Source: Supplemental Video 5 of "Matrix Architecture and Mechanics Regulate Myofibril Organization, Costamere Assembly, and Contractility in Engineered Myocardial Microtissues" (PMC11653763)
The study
The authors seed purified human iPSC-derived cardiomyocytes, without stromal cells, on synthetic electrospun dextran vinyl sulfone fibre matrices hung between pairs of flexible PDMS posts. They vary fibre alignment, matrix stiffness and post stiffness separately and examine tissue structure and mechanical function.

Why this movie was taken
It is part of the comparison of post (boundary) stiffness, here on randomly oriented fibres. Brightfield, no fluorescent marker. Two panels, each one tissue (about 100 cells in a typical tissue) spanning an upper and a lower rectangular post: left, soft posts (0.41 N/m); right, stiff posts (1.2 N/m). Both matrices are random and soft (0.68 kPa), as labelled. Contractility was generally assessed after 7 days of culture. The methods give 65 frames per second at 37 °C for videos of spontaneous contraction; no clock is printed, and the playback rate relative to real time is not stated. Post deflection is used to calculate force. Scale bar 100 µm.

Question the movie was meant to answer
How do the tissue and its posts move over time, and does this differ between soft and stiff posts?

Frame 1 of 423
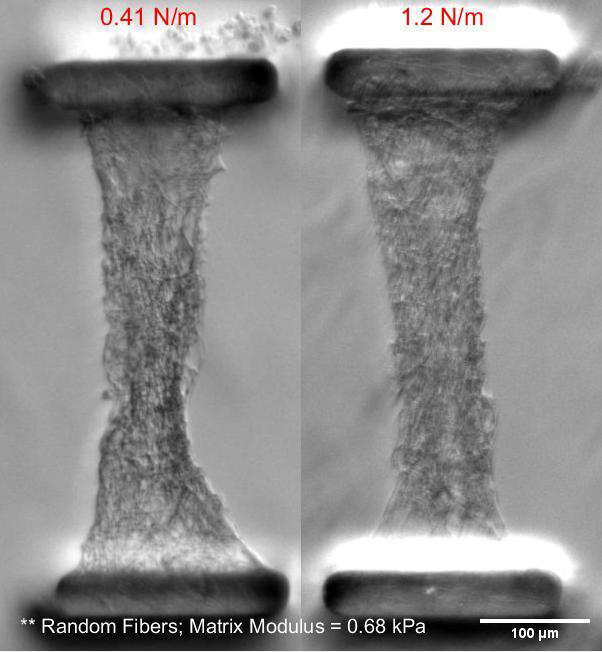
Each tissue is a sheet of roughly a hundred human iPSC-derived cardiomyocytes on a suspended dextran fibre mat, anchored at both ends to flexible PDMS posts. In cardiomyocytes generally, a spontaneous action potential lets calcium in through L-type channels and triggers release from the sarcoplasmic reticulum. Calcium binding to troponin then lets myosin shorten the sarcomeres, and coupling through gap junctions can make the cells beat together. The pull passes through cell adhesions and fibres to the posts, which act as springs: force is stiffness times deflection, so at equal force the 0.41 N/m posts should bend about three times as far as the 1.2 N/m posts. The movie therefore asks how much shortening each boundary permits.

Both tissues already span their posts, and their free edges bow inward between wider anchorages, as expected when cells and matrix carry lateral tension. The soft-post tissue has the sharper waist, above a flared lower anchorage. Lengthwise texture in both suggests that cells or fibres have been drawn along the post-to-post axis despite the random matrix, though brightfield cannot resolve sarcomeres. The soft posts stand slightly closer together, possibly through greater resting tension, but one frame cannot separate this from post geometry or from a contraction under way.

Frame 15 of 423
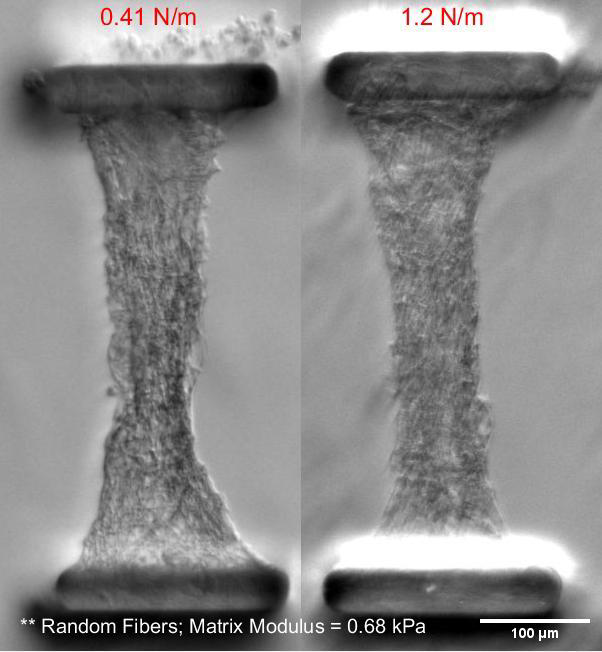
Both tissues contract within this interval: the cardiomyocytes shorten and draw their posts inward, presumably on a calcium transient. The stiff-post tissue starts by about frame 5 and the soft-post tissue about three frames later. Both then shorten steadily, over similar times, and by frame 15 the soft-post tissue has caught up most of the way. Because these are separate recordings, that offset says nothing about excitation timing. Frame 1 shows near-resting states, so a contraction already under way does not explain the closer soft posts.

By frame 15 each soft post has moved in about 4 µm, the upper stiff post nearly 3 µm and the lower stiff post only about 1.6 µm. On average that is less than the threefold difference expected at equal force, so the stiff-post tissue may be pulling harder. The two ends of one tissue should carry nearly equal pull, so the unequal stiff posts probably differ in effective stiffness or in the height of attachment, and their mean is the safer guide.

Both tissues also narrow as they shorten, by about 5–6 µm in the upper half of the stiff-post tissue. Active tension therefore draws the sides of the random network inward, probably with out-of-plane thickening. The soft-post waist also shifts sideways by about 4 µm, perhaps because tension straightens its asymmetric load path.

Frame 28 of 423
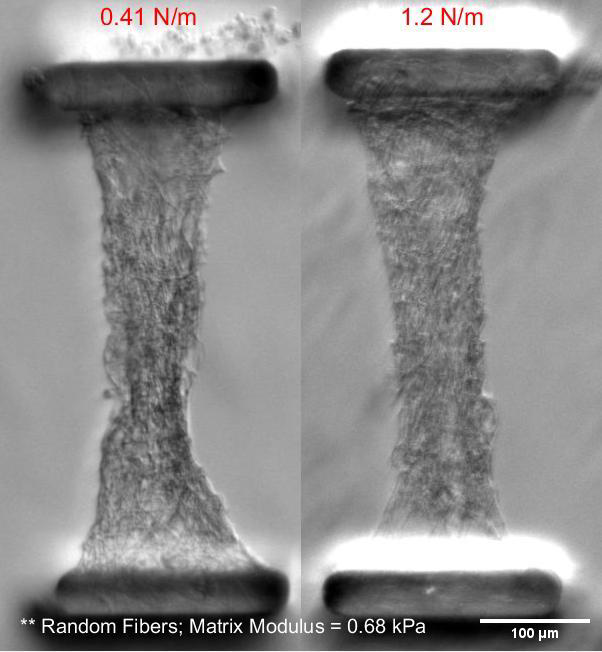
Both tissues reach peak shortening and then relax. The stiff-post tissue peaks near frame 17 and the soft-post tissue near frame 19, after which the posts spring outward. In cardiomyocytes, SERCA pumping calcium back into the sarcoplasmic reticulum and sodium-calcium exchange expelling it allow cross-bridges to detach. The bent posts and stretched fibres then probably return stored elastic energy and re-lengthen the cells, so post recoil reflects falling active force.

At peak each soft post is pulled in about 4.4 µm and the stiff posts about 3.0 and 1.6 µm. Compared at their own peaks, a phase mismatch no longer explains why the ratio is below three, which strengthens the case for greater force against the stiff posts. By frame 28 about three quarters of the soft-post stroke and nine tenths of the stiff-post stroke have been recovered. The stiff-post tissue is further along mainly because it began earlier.

The stiff-post tissue widens again as it lengthens, and the soft-post waist swings back sideways. These reversals mark both changes as elastic parts of the beat rather than lasting remodelling.

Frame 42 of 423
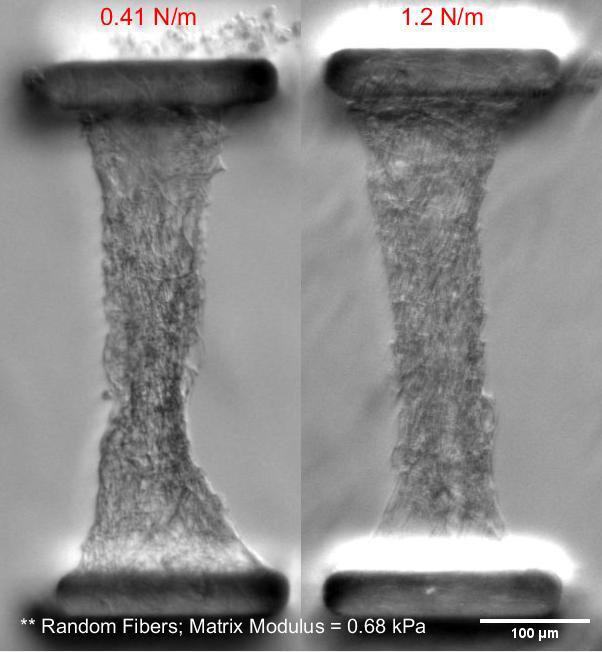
Both tissues finish relaxing and settle into diastole, with no new contraction in this interval. The cardiomyocytes on soft posts complete the last quarter of their re-lengthening: both posts move outward by about 1 µm, nearly all before frame 35, then hold still. The stiff posts have only about 0.2–0.3 µm left to recover. A slow final tail is common in cardiac muscle, as the last calcium is cleared and cross-bridges detach. The fall from near peak to near rest takes about nine frames in both tissues, so the later finish on soft posts follows from a later start and gives no sign that the weaker spring slows recoil.

Even in this quiet state the soft posts remain roughly 11 µm closer together, and both waists persist. The closer spacing is therefore not residual beat shortening. It fits resting tension bending the compliant posts further, though different initial post spacing remains possible. The pause itself suggests discrete pacemaker-like beats rather than sustained contracture.

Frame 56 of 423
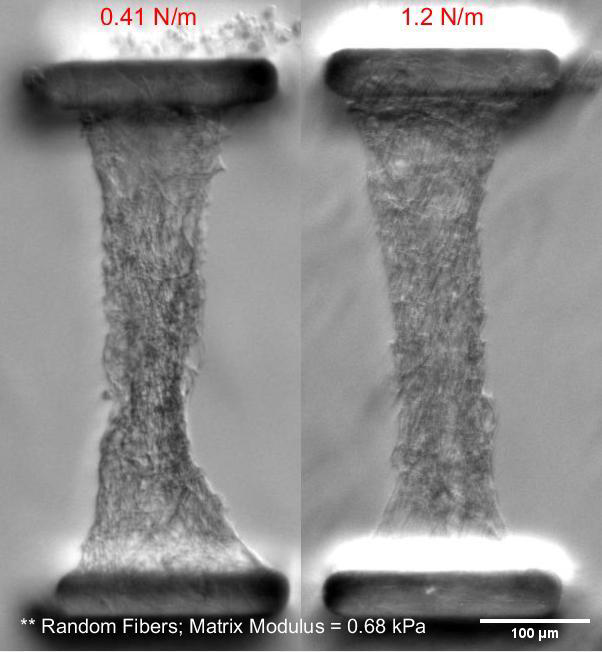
Both tissues stay in diastole: neither pair of posts moves measurably, and the cell texture and free edges keep their positions throughout. The slow re-lengthening on the soft posts has therefore finished, and both tissues now give a steady baseline for measuring the next beat.

Mechanical quiet need not mean electrical quiet. In iPSC-derived cardiomyocytes, which are usually immature, inward pacemaker currents and spontaneous calcium release can slowly depolarize the membrane toward threshold between beats. That may be happening here, but unlabelled brightfield cannot show it. The absence of local twitching suggests that no group of cells is contracting on its own, consistent with well-coupled cells.

The closer soft posts and inward-bowed edges also hold steady, so any tension maintaining them is static, from cell tone, matrix prestress or both. Beat force counted only from this baseline would leave that resting load out.

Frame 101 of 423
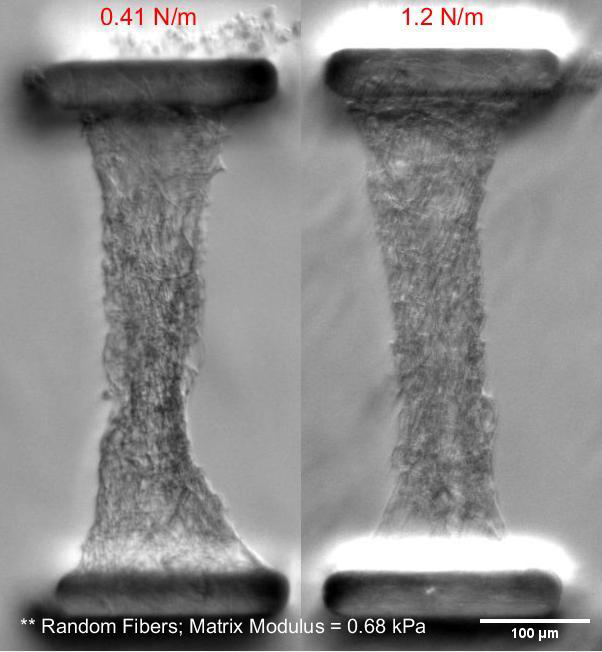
Both tissues fire a second full beat and return to diastole. The cardiomyocytes begin to shorten near frame 62, reach peak shortening near 74 and are almost fully re-lengthened by about 86, so the states at frames 56 and 101 are two separate rests. Each soft post again moves in about 4.4 µm and the stiff posts about 3.0 and 1.6 µm, the same strokes as in the first beat, so calcium activation and load are probably similar from beat to beat.

The stiff-post tissue led the first beat by two to three frames, but here the two start together. The interval between onsets was therefore about 54 frames on soft posts and 57 on stiff posts. In real time at 65 frames per second that would be close to 0.85 s, or about 70 beats per minute, plausible for spontaneous iPSC-derived cardiomyocytes. The unequal intervals suggest that each tissue follows its own pacemaker drift.

Contraction fills roughly 23 frames and rest about 30. The posts regain their earlier spacing without measurable creep, so resting tension, whether from cells or matrix, stays balanced by post stiffness on this timescale.

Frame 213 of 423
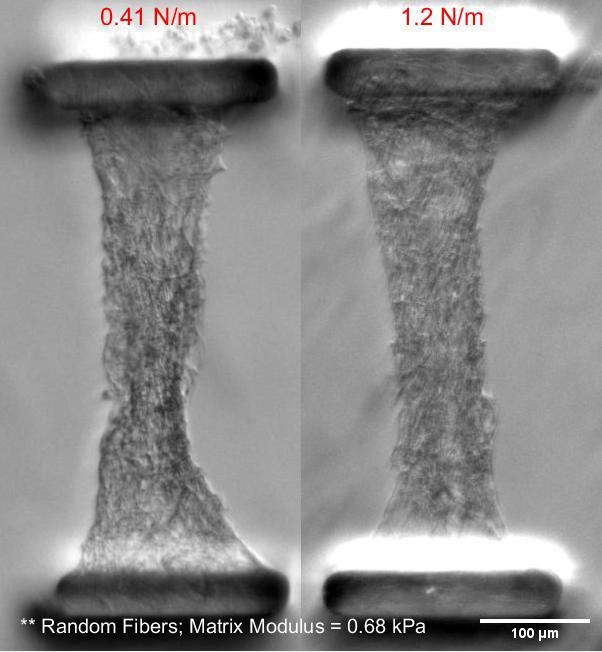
Both tissues fire two more beats and then return to rest. The cardiomyocytes on soft posts begin shortening near frames 117 and 171 and peak near 128 and 183. The stiff-post tissue starts near 119 and 176 and peaks near 131 and 187. It led the first beat and matched the second, and now trails by about two and then four frames. A steadily growing lag is what two independent, regular pacemakers with slightly different cycle lengths would give: about 55 frames on soft posts and 57 on stiff posts.

The soft-post waist is pulled about 4 µm sideways and 2–3 µm toward the upper post in each beat. The repeated path means that the load route through cells and fibres is reproducible. The stiff-post tissue narrows again, and its lower half also shifts about 3 µm sideways, so lateral motion is not peculiar to soft posts.

Both tissues rest for about 30 frames between beats, ample for calcium removal by the usual pumps and exchangers. Posts and edges regain their resting positions, which indicates elastic recoil with no measurable creep or remodelling.

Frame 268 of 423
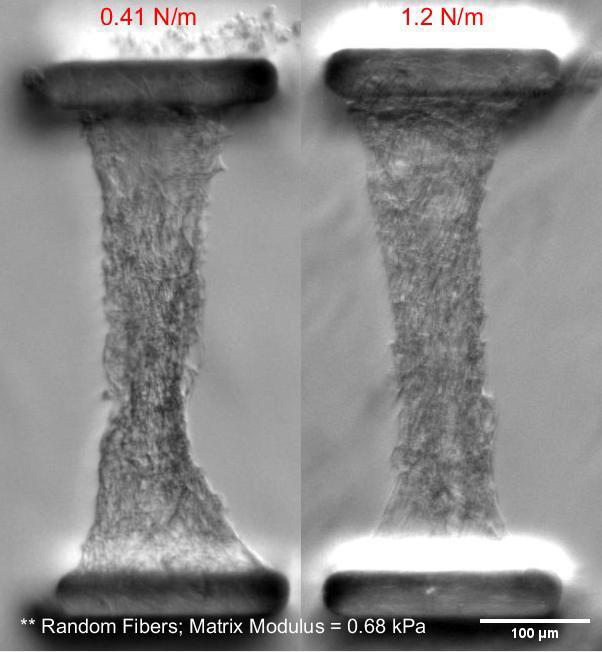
Both tissues fire their fifth beat, now clearly out of step. The cardiomyocytes on soft posts start near frame 226, peak near 238 and are nearly re-lengthened by 250. Those on stiff posts start near 232, peak near 244 and finish near 255. At frame 231 the soft-post tissue is already two-thirds shortened while the stiff-post tissue is still at rest, and at 250 the stiff posts still hold about 40% of their deflection. The lag has grown to about six frames, so a shared pacing rate is unlikely and separate spontaneous rhythms fit better.

The intervals remain about 55 and 57 frames, so both rhythms are regular. Contraction again lasts about 23 frames in each tissue, so action potential and calcium transient duration have probably not changed.

The strokes also repeat, about 4.4 µm per soft post and 3.0 and 1.6 µm for the stiff posts. The soft-post waist swings sideways while the stiff-post tissue narrows, and both regain their earlier spacing without measurable creep.

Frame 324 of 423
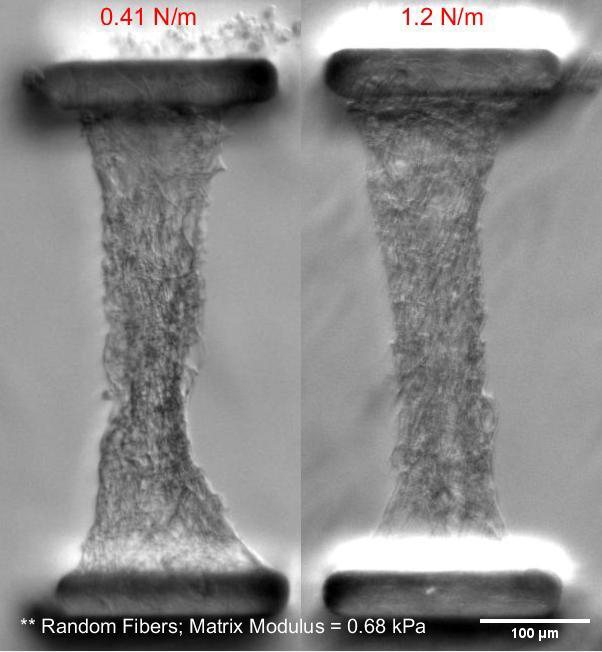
Both tissues beat and relax again, with the stiff-post tissue trailing further. The cardiomyocytes on soft posts start near frame 281, peak near 292 and are nearly re-lengthened by 304. Those on stiff posts start near 289, peak near 301 and finish near 312. At frame 287 the soft-post tissue is 80% shortened while the stiff-post tissue has not begun. The lag is now about eight frames and has grown by about two per beat, which supports independent pacemakers over pacing at one common rate.

Each tissue keeps its own interval, about 55 frames on soft posts and 57 on stiff posts, or roughly 71 and 69 beats per minute if playback is real-time at 65 frames per second. That difference is small, and in one tissue each it cannot be credited to post stiffness.

The soft-post waist again shifts about 4–5 µm toward its concave, flared side, as expected if tension straightens a curved load path. The stiff-post tissue narrows again. Posts and edges then regain their resting positions, so neither tissue shows measurable creep.

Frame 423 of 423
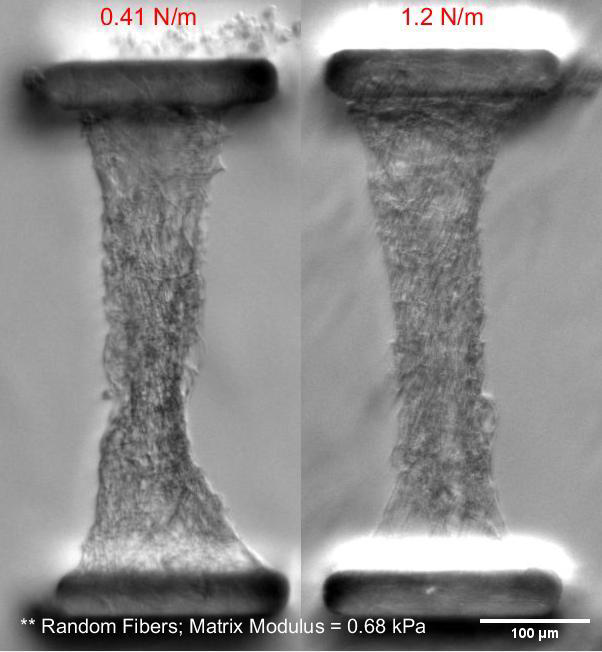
Both tissues beat twice more, and only the soft-post tissue ends fully in diastole. Its cardiomyocytes peak near frames 347 and 401 and are quiet by about 416. The stiff-post tissue peaks near 357 and 414 and still holds about a fifth of its deflection in the last frame. It now starts its beat as the soft-post tissue reaches peak: at frame 402 one is fully shortened and the other has barely begun. The lag of about twelve frames has built up steadily, as two independent spontaneous rhythms would produce.

The strokes, durations and sideways swing of the soft-post waist match the earlier beats, and the soft posts recover their spacing without measurable creep. The stiff posts did so in the rest before their final beat. Neither tissue shows fatigue or potentiation over the movie.

Taking about 4.4 µm per soft post, beat force is roughly 1.8 µN. The stiff posts give 3.6 µN at the upper end and 2.0 µN at the lower, a mean of 2.8 µN. The two ends should balance, so the true value is uncertain. The stiffer boundary thus permits less shortening but probably higher force, in one tissue each.

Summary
Each tissue is a coupled sheet of iPSC-derived cardiomyocytes working as a small auxotonic muscle. In cardiomyocytes generally, a calcium transient lets sarcomeres shorten. Here the cells pull through the fibre mat on spring-like posts, which store elastic energy and recoil as active force falls.

Each tissue contracts eight times at its own steady rhythm. The soft-post tissue peaks near frames 19, 74, 128, 183, 238, 292, 347 and 401, and the stiff-post tissue near 17, 74, 131, 187, 244, 301, 357 and 414. The periods are about 54.6 and 56.7 frames, or roughly 71 and 69 beats per minute if playback is real-time at 65 frames per second. The stiff-post tissue leads the first beat by two frames and trails the last by about twelve, so the two are not synchronised. In both, contraction lasts about 23 frames, followed by about 30 of diastole.

Strokes repeat almost exactly, and both tissues regain the same resting shape between beats without measurable creep. In the last frame the soft-post tissue is at rest, while the stiff-post tissue still has about a fifth of its stroke to recover.

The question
Partly answered. Both tissues shorten along their length, draw their posts inward and recoil in every beat. Each soft post moves about 4.4 µm. The stiff posts move 3.0 µm (upper) and 1.6 µm (lower). Total shortening is 8.8 against 4.6 µm, about 2.1% and 1.1% of tissue length. Rise and relaxation take about the same time in both, so the soft posts move about twice as fast.

Force is about 1.8 µN on soft posts and 2.8 µN on average on stiff ones (3.6 and 2.0 µN at the two ends). The stiffer boundary therefore permits less shortening and probably carries more force. The two ends of one tissue should balance, so the unequal stiff posts probably reflect differences in effective stiffness, attachment height or imaging plane, and the size of the force difference is uncertain. Frames 1–35 and 56–101 show the comparison best. One tissue per condition leaves its generality open.

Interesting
1. Beat work may change less than force. The energy stored in both posts together is about 8 pJ (soft) and 7 pJ (stiff), so the cells may trade shortening for force. Confidence is low, because displacement error is squared and the stiff posts disagree. Tracking many tissues over more post stiffnesses, with each post calibrated, would test it.

2. Shortening is not a simple lengthwise squeeze. The soft-post waist swings 4–5 µm toward its concave side, and the lower half of the stiff-post tissue swings about 3 µm sideways. Both narrow. In the stiff-post tissue the middle is drawn toward the lower post, so a segment near that anchorage appears to shorten by several percent while the stretch above it lengthens slightly. Uneven cell strength or fibre layout would explain this, and post stiffness need not be involved. The sideways motion is clear; the local strain is less certain, because brightfield texture also changes with depth. Strain maps with sarcomere and fibre labelling would tell.

3. The rhythms drift apart by about two frames per beat, which argues against common pacing or a looped clip and fits separate spontaneous pacemakers. In the companion aligned-fibre movie the two tissues beat about every 78 and 58 frames, so rates vary between tissues. Confidence in the drift is high; whether post stiffness affects rate cannot be judged from single tissues. Beat rates from many tissues, with calcium imaging, would separate these.

